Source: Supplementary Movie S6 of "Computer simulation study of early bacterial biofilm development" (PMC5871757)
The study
The authors model early, two-dimensional growth of bacterial microcolonies as a competition between cell growth and passive diffusion, and compare the simulations with microscope images of the rod-shaped bacterium Pseudomonas putida on a surface.

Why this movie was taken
It is one of four time-lapses of individual cells (wild type or mutant, with or without dextran sulfate). The cells here are MRB52, a non-motile, attachment-deficient strain lacking fleQ, the master regulator of flagellar biogenesis and biofilm formation. They were allowed to attach for only five minutes to a polystyrene well, then covered with LB medium containing dextran sulfate (0.25% according to the text), a polymer that raises viscosity. Single panel, grey-scale phase contrast, 40X objective, inverted microscope, no fluorescent marker. The matching figure compares time 0 with 10 minutes, and the text mentions a 10-minute incubation; the frame interval is not stated (61 frames). No clock or scale bar. The paper does not identify the granular clumps in view.

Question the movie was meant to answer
How do the positions of individual surface-associated mutant cells behave over time in this medium?

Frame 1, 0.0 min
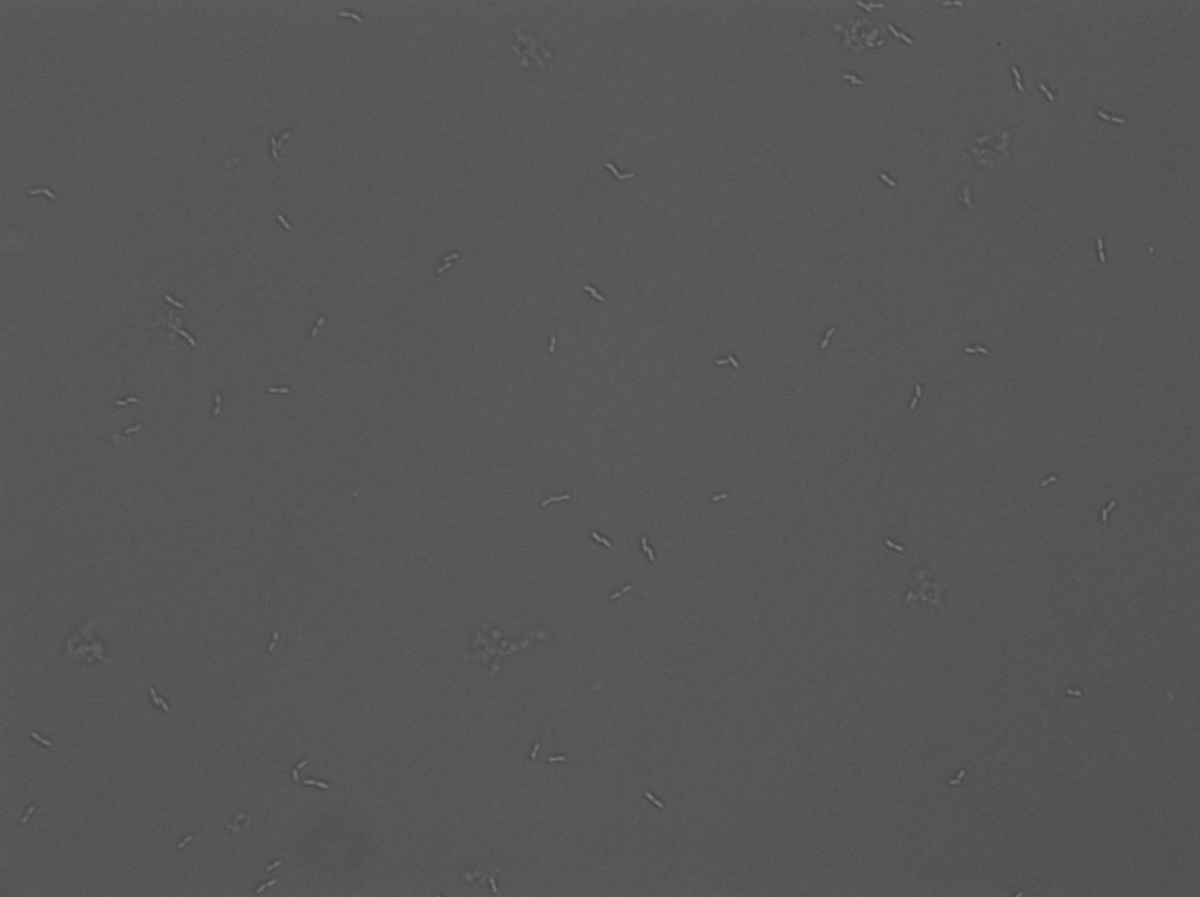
These are Pseudomonas putida rods lacking FleQ, settled on polystyrene after only five minutes of contact. In P. putida, FleQ switches on the flagellar genes and, together with the second messenger c-di-GMP, helps control adhesins and matrix components, so this mutant can neither swim nor grip firmly. Any movement should therefore be passive: thermal collisions jostle and rotate each rod, while weak surface contacts and the drag of the medium resist. Dextran sulfate raises that drag, so the movie asks whether viscosity can hold cells in place when adhesion is poor. This matters because daughters form a compact microcolony only if growth outpaces their dispersal.

At the start the population is sparse, mostly single rods and end-to-end pairs separated by many cell lengths, with no compact microcolony of clearly resolved rods. Many pairs show a pale gap or a kink at the junction, as expected of cells dividing or just divided in rich LB, with daughters still joined or close together. Most rods lie flat in a shared focal plane, which places them at or near the surface, but one frame cannot separate anchored cells from hovering ones. The fainter granular clumps remain unidentified; they could be cell aggregates or precipitated material.

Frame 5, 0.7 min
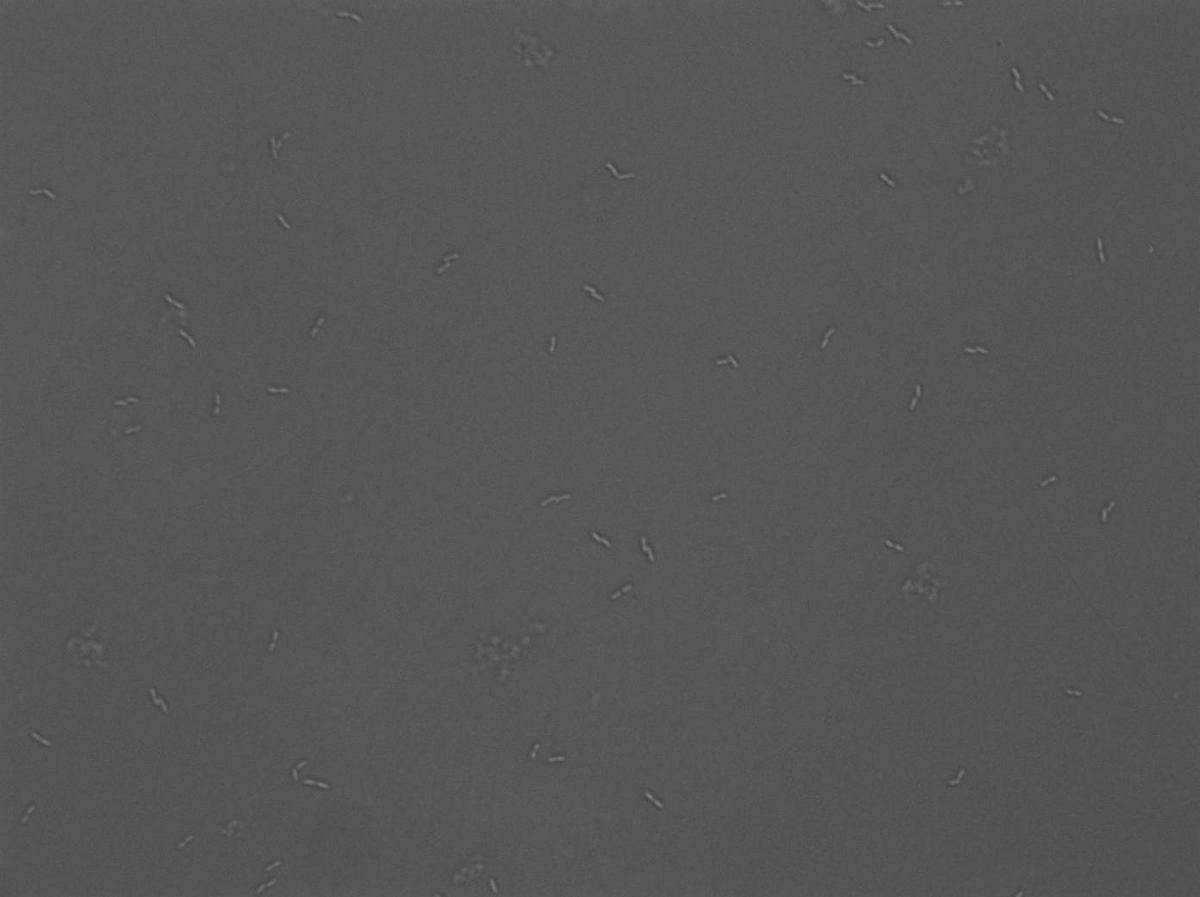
The rods are staying put: over these first 40 seconds almost every single cell and pair keeps its place and angle, and kinked pairs keep their kinks. That is not how this mutant behaves in plain medium. Earlier work found fleQ-mutant cells on polystyrene in Brownian motion and not immobilised (PMC5026340), and in the study's companion movie of MRB52 without dextran sulfate single rods typically shift more than half a cell length between successive frames, turning and tipping on end. Dextran sulfate therefore probably does the holding here, although these are separate samples. Drag alone would slow rods without locking their angle, so the polymer may also promote contact with the polystyrene, for example by crowding cells onto it (depletion attraction).

The granular material behaves differently in the same medium. One clump slides about two pair lengths, mostly out of view, uncovering a faint pair that stays where it was. A small faint body near another clump changes shape and orientation, as if tumbling. This material seems only loosely held, or suspended just above the rods, and the medium is still fluid enough to let it move.

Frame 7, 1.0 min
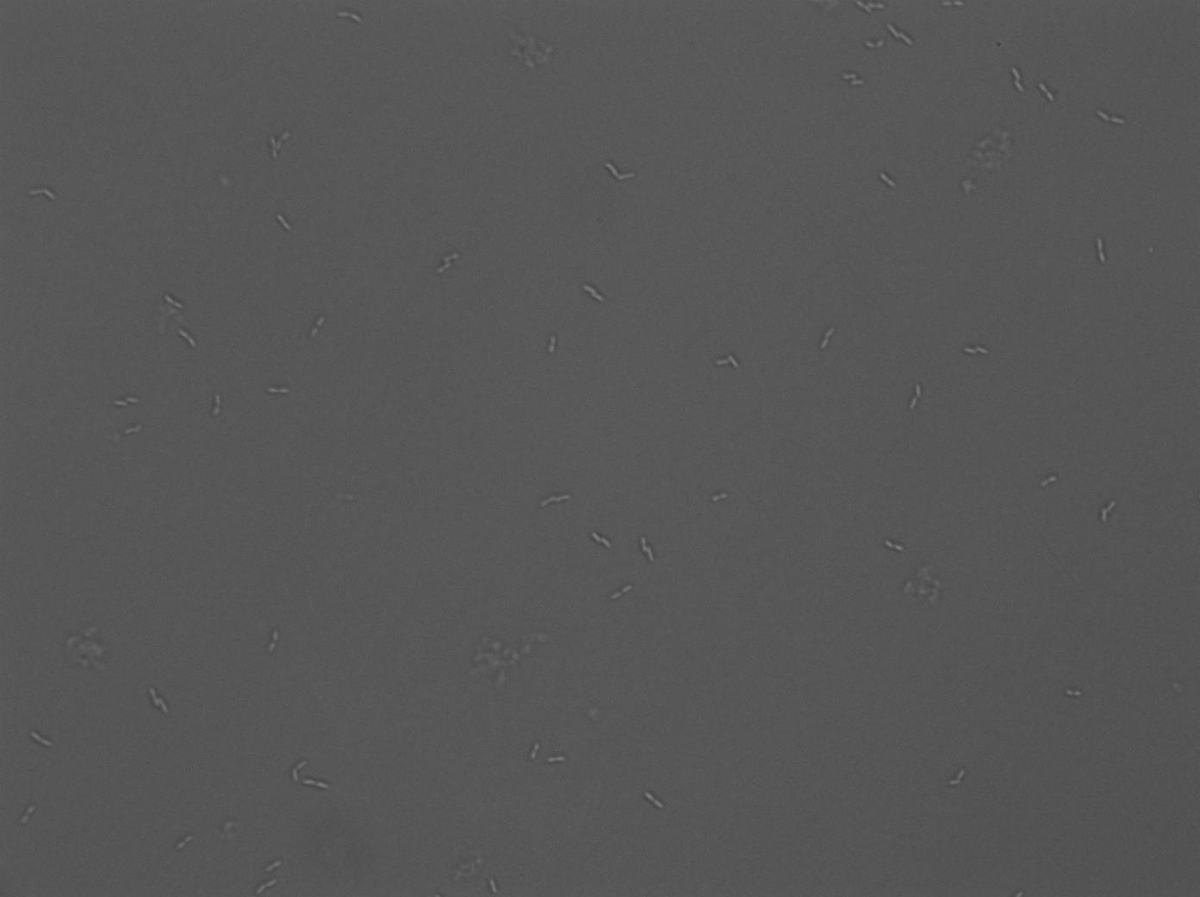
One pair's link gives way while the rest of the population stays fixed. At the upper right, a pair joined by a bright, stepped junction opens within about 20 seconds into two short, roughly parallel cells with a gap between them, and each stays beside the other. This looks like daughters parting after division, with the surface keeping both close; a failing junction between cells already divided would look the same. Elsewhere singles and pairs keep their places and angles, with no clear detachment or arrival, and growth so far is only about two percent.

The small faint bodies serve as a rough internal control for the medium. The one beside the clump goes from slanted to flattened to compact without leaving its neighbour, as expected of a particle tumbling by thermal motion. Two isolated ones shift by roughly half a pair's length, and faint material next to one rod pair largely disappears, leaving the pair in place. Bodies about the size of a cell can therefore still turn and drift within seconds here, which strengthens the case that surface contact, not viscosity alone, holds the rods. The comparison is imperfect, because these bodies are unidentified and probably lie at a different depth.

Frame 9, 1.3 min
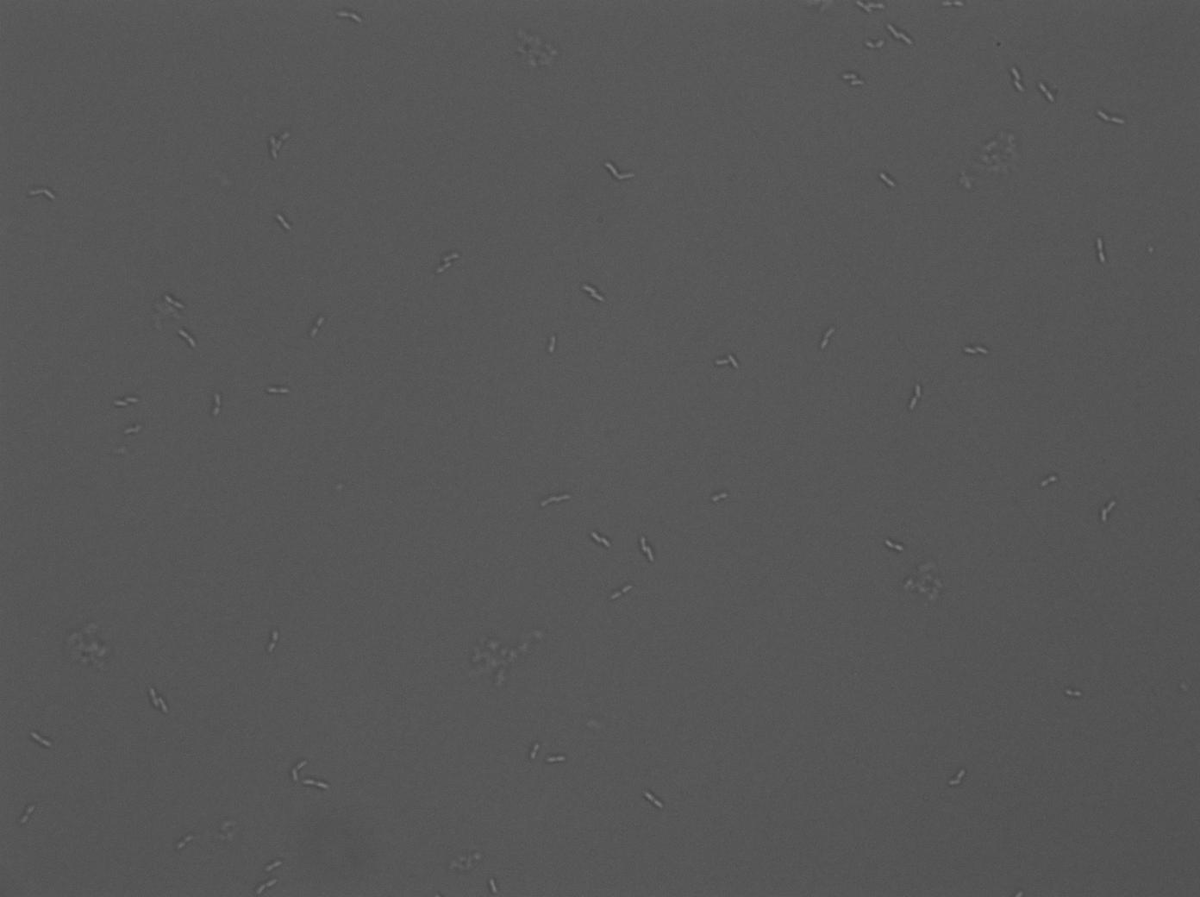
The rods remain locked in place and angle while the loosely held material keeps jostling, and the directions of that motion now help explain it. An isolated faint body on the right shifts by about a third of a pair's length and goes from elongated to compact. Over the same 20 seconds, the body below the central rods moves about half a pair's length roughly at right angles to it and goes from compact to flattened. Two of the upper clumps also edge one way, while the clump near the lower margin edges the other. A current through the well would carry everything together, so this scatter fits independent thermal motion, the passive diffusion considered in the study's model.

The larger clumps therefore look mobile but slow, rather than firmly settled. Some faint bodies dim or reshape, probably by tilting or drifting in depth, so fading alone does not show that they leave or break up. The rods experience the same kind of thermal buffeting without visibly turning, which again points to surface contact, even in cells lacking FleQ.

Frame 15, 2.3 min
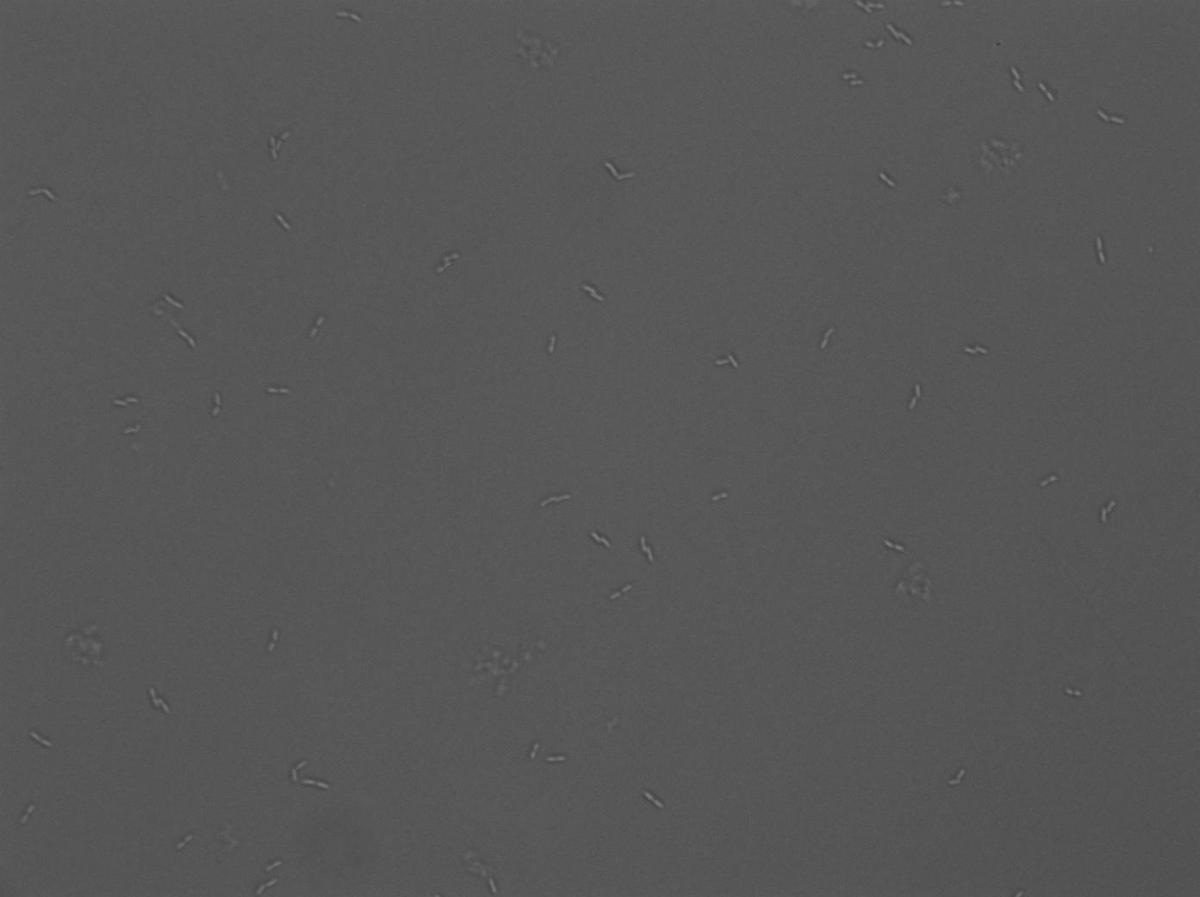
The rods stay held through another minute, even where loose material reaches them. A granular clump near the lower margin drifts and tilts until it meets, or overlies, the end of a single rod, yet that rod does not turn or shift. At most, one faint pair on the left margin of the population may have kinked slightly, too little to call a release.

The small body beside an upper clump now moves away by most of a pair's length, gradually and with small reversals, leaving a clear gap. Its earlier closeness was therefore weak association or chance, not a firm bond. Other bodies shift in different directions, still without a shared current. Shifts this small over a minute suggest diffusion slowed by the dextran medium or by the nearby surface, though one path cannot give a viscosity.

The held cells are growing: across the population, pairs now span about 4–5% more than at the start, so the medium that fixes them does not stop elongation.

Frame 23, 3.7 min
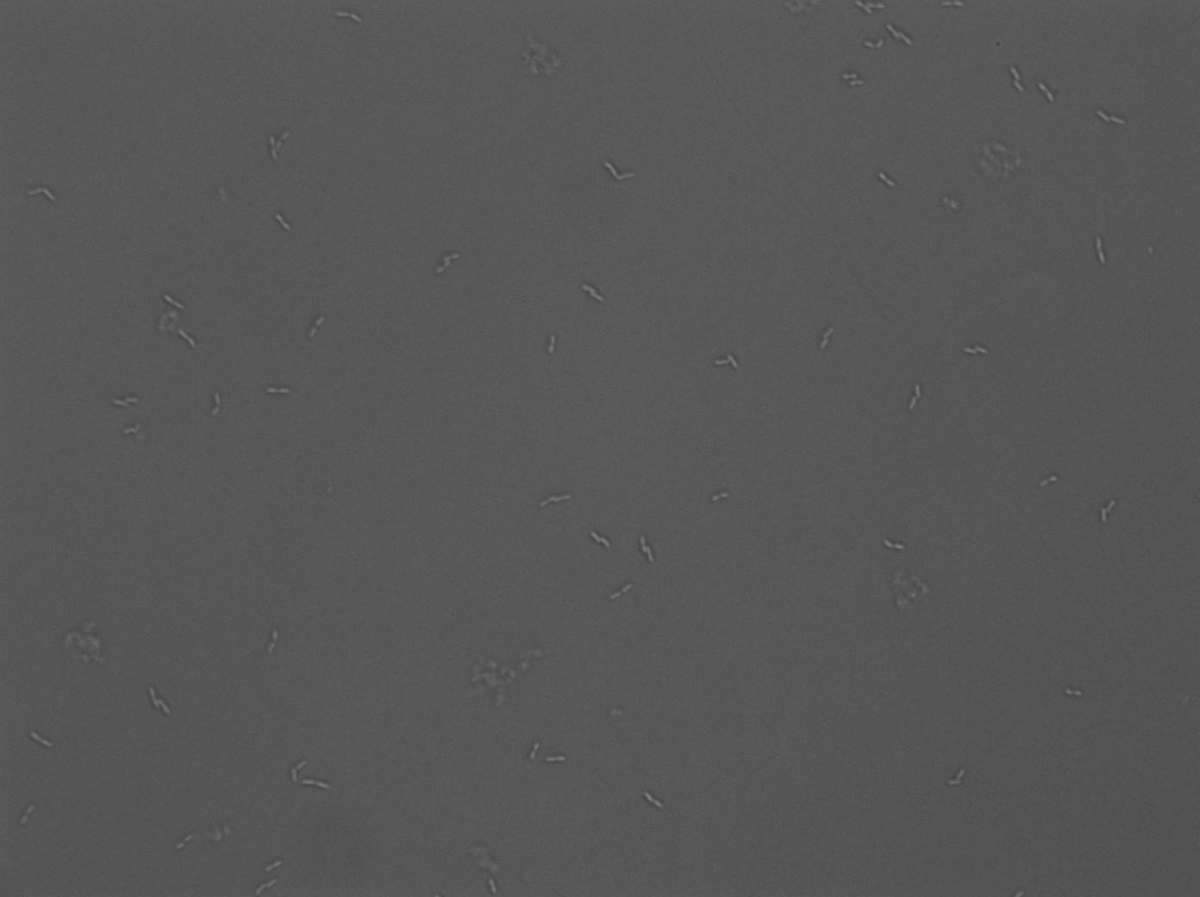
The FleQ-lacking rods still hold their places and angles, so this hold has now outlasted almost four minutes of thermal buffeting. The most useful test is at the lower margin: the granular clump that had met or overlain a rod's end edges back, leaving that rod where it was. Their contact was probably a chance overlap rather than a firm bond.

The loose material keeps rearranging. The small body beside the upper clump passes through upright, flattened and slanted poses between observations, and a larger clump near a rod pair slowly changes outline while staying together. That suggests a cohesive aggregate rocking or turning, although shifting parts could look the same. Faint material between two rods on the left becomes a clearer cluster, by gathering or by moving into focus, yet neither neighbour shifts.

The cells meanwhile keep elongating: almost every pair is now longer than at the start, by about 6–7% in the middle of the range.

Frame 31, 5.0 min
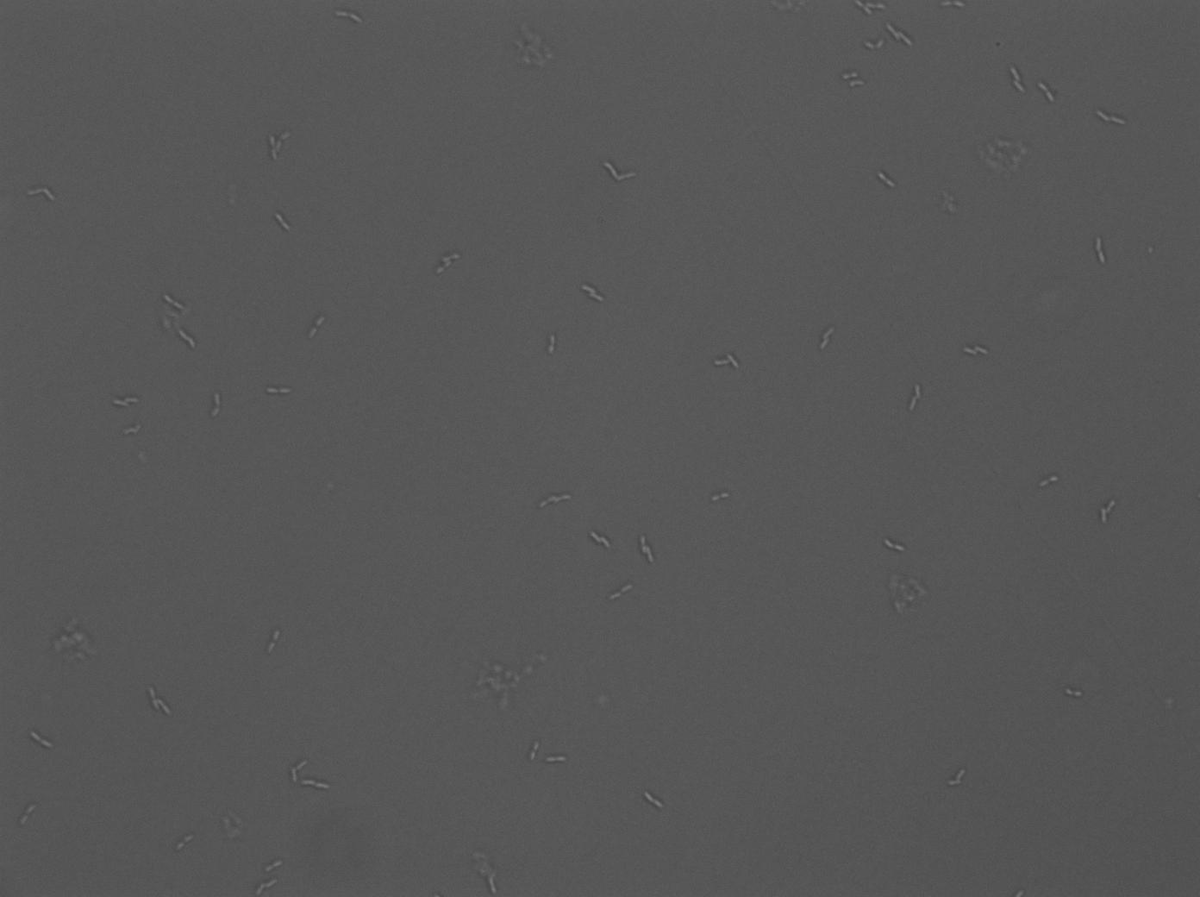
The FleQ-lacking rods keep growing without drifting: at five minutes pairs span about 10% more than at the start, yet their centres have barely moved. Viscosity alone explains this poorly. The loose bodies spread only about two to three times more slowly here than single rods of this mutant do in the companion movie without dextran sulfate, and even a tenfold slowing should let a free rod wander by about a cell length in this time. Contact with the polystyrene, probably promoted by the polymer, therefore does most of the holding, in cells that lack flagella and FleQ-driven adhesins.

The loose material around them keeps dispersing. A faint patch that touched a pair on the left moves most of a pair's length away without turning that pair. An isolated body below the central rods shifts by more than half a pair's length, in uneven steps with small reversals, and clumps elsewhere edge in different directions, still without a shared current. The cluster between two left-hand rods becomes less distinct, so its earlier clarity was not a stable aggregation, though defocus could also explain the fading.

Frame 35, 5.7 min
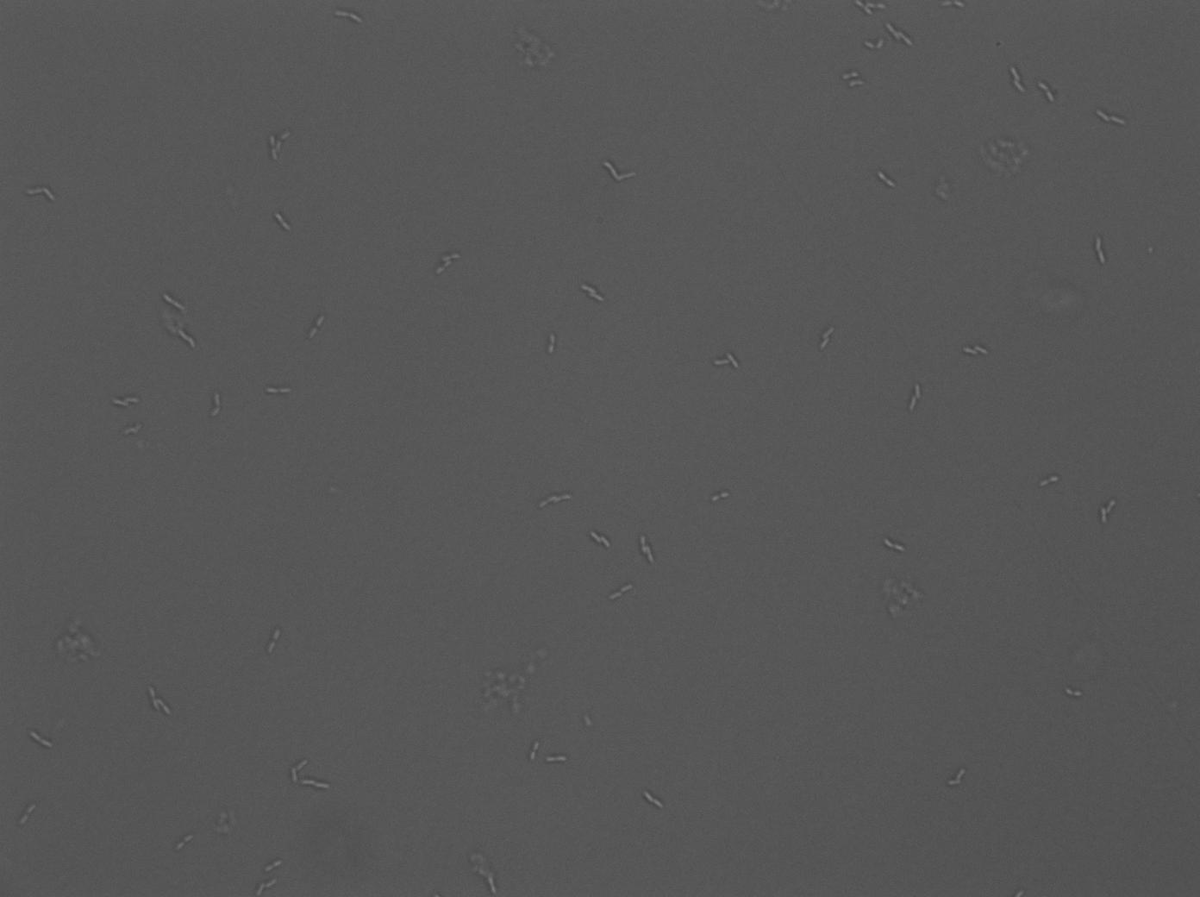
The FleQ-lacking rods remain surface-held, with no clear detachment, while a small body below the central rods gives the best view yet of free motion in this medium. It alternates between a compact spot and a short slanted rod, and travels most of a pair's length in uneven steps with a small reversal. That is how a single unattached cell might look as it tumbles between end-on and side-on poses, but its identity is unconfirmed. If it is a cell, neither the dextran medium nor the nearby surface stops an unheld rod from diffusing, and the stationary rods must differ by being in contact with the polystyrene.

On the left, the faint cluster between two rods shifts toward the lower one and looks more compact, yet neither rod turns. Elsewhere the clumps edge in differing directions, so thermal motion still explains them better than a current. A faint, diffuse body on the right becomes rounder, probably by changing depth.

